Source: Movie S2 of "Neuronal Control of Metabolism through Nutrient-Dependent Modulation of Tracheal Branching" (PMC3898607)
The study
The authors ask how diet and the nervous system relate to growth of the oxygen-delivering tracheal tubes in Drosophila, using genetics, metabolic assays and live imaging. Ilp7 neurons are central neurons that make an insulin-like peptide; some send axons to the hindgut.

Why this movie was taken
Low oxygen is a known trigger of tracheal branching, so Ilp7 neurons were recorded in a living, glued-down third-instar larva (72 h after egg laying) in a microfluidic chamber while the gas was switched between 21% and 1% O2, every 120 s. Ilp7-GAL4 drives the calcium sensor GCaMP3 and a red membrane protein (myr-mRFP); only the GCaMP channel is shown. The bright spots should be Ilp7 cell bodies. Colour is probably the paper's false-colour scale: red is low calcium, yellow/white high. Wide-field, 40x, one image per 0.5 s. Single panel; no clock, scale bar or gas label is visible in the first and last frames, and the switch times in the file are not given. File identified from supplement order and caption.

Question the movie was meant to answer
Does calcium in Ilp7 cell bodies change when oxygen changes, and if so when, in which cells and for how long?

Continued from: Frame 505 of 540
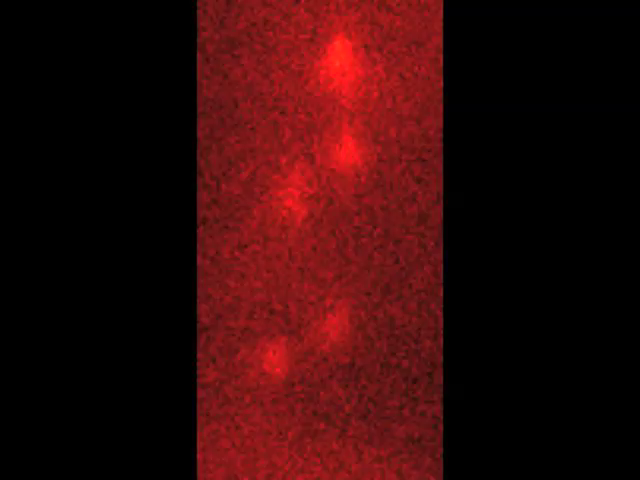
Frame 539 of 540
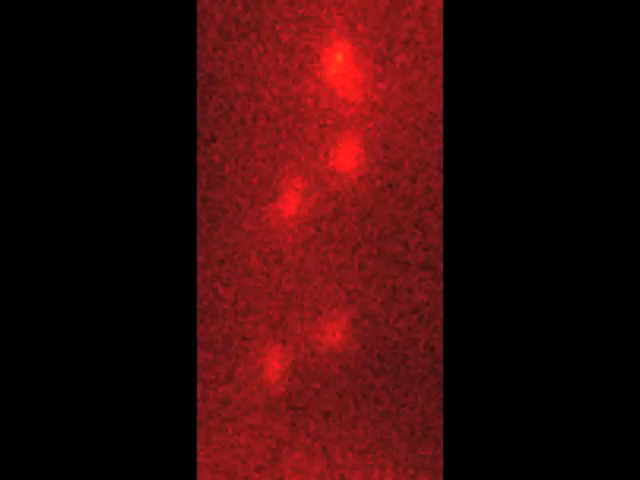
The Ilp7 neurons stay near a low-calcium state to the end, about 119 s after the 21% O2 label, with no return of the shared bursts seen under 1% O2 or of the single-cell flares of the first normoxic period. Only small fluctuations persist: GCaMP3 in the neighbour stays level, the brightest cell's core lifts slightly, and the distant pair flickers. The third cell alternates between diffuse and compact with no more than a slight net rise, which small focus changes could explain.

Across the one cycle, hypoxia accompanied repeated bursts on a raised calcium floor, strongest in the group of three, which subsided within about 15 s of the reoxygenation label. That fits reversible, oxygen-dependent excitation, probably through oxygen sensors upstream or in the cells themselves, better than energy failure. However, spontaneous transients occurred before the hypoxia label, movement remains uncorrected, and the movie shows neither peptide release nor tracheal branching.

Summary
Ilp7 neurons make an insulin-like peptide, and GCaMP3 reports calcium that probably enters their cell bodies during firing. Times assume 0.67 s per frame, since the gas labels start 180 frames apart. In 21% O2 (0 to 120 s), calcium was low but the cells gave separate transients: six clear ones in the brightest cell, four in the third cell, and one strong surge shared with the neighbour near 99 s. About 4 s after the 1% O2 label began to appear, the grouped cells gave a burst lasting seconds, and the tissue background dimmed. The third cell and distant pair fired again at about 20 s, and the brightest cell and neighbour from about 27 s. Bursts then recurred on a raised floor, with short pauses, until oxygen returned at 240 s. The distant pair joined more weakly and often out of step. After the 21% label, calcium fell in all five cells, mostly within 15 s, and no cell gave a clear transient before the end at 360 s. Repeated falls and restarts fit continuing, oxygen-dependent drive balanced by calcium clearance, better than energy failure. Whether that drive comes from upstream sensors or the neurons themselves is unknown.

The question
Partly, with a clear answer for this one cycle. Calcium appears to rise under 1% O2 and fall after reoxygenation. The first shared rise follows the label within seconds (frames 187 to 195), and the tissue background falls by about a fifth at the same time and recovers slowly after reoxygenation. That fits flavin fluorescence tracking tissue oxygen (PMC6125806) and suggests low oxygen had arrived. The main response starts 20 to 32 s after the label (frames 212 to 229) and recurs until oxygen returns (frames 251 to 355). All five cells take part, but the group of three responds most strongly. Signal falls from about frame 361 and is low in frames 437 to 539. The normoxic transients (including frame 149), uncorrected movement and a single cycle in one larva limit causal claims. Saturation limits measurement of amplitude.

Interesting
1. The hypoxic response has two phases: a brief burst, then prolonged activity. Fast sensing followed by slower recruitment could explain this. Confidence is low to moderate, because the first burst has some resemblance to the pre-label surge, though it involved all five cells and was stronger in most of them. Repeated gas steps with a tissue oxygen probe, air-to-air switches and guanylyl cyclase knockdown would test it.

2. The two clusters respond differently. In hypoxia the grouped cells rise and fall closely together, and the distant pair less so with them; the outer distant cell is strongest at about 20 s, before the main group response. They could be subtypes with different inputs or targets. I am moderately confident of the difference, less of its cause, since depth and expression may contribute. Volumetric GCaMP/myr-mRFP ratios combined with tracing of hindgut projections would test this.

3. Grouped cells burst every 5 to 9 s for about 40 s of hypoxia (frames 251 to 319), pause and restart, sometimes within one frame of each other (frames 353 to 355), and then fall silent after reoxygenation, quieter than before hypoxia. The interval is within the range of fictive crawling waves (PMC4637366), so locomotor drive is possible, as is a period of suppression afterwards. Confidence is low to moderate because movement could mimic part of this. Recording isolated nerve cords, voltage imaging and blocking synaptic input would separate movement, shared drive and intrinsic bursting.

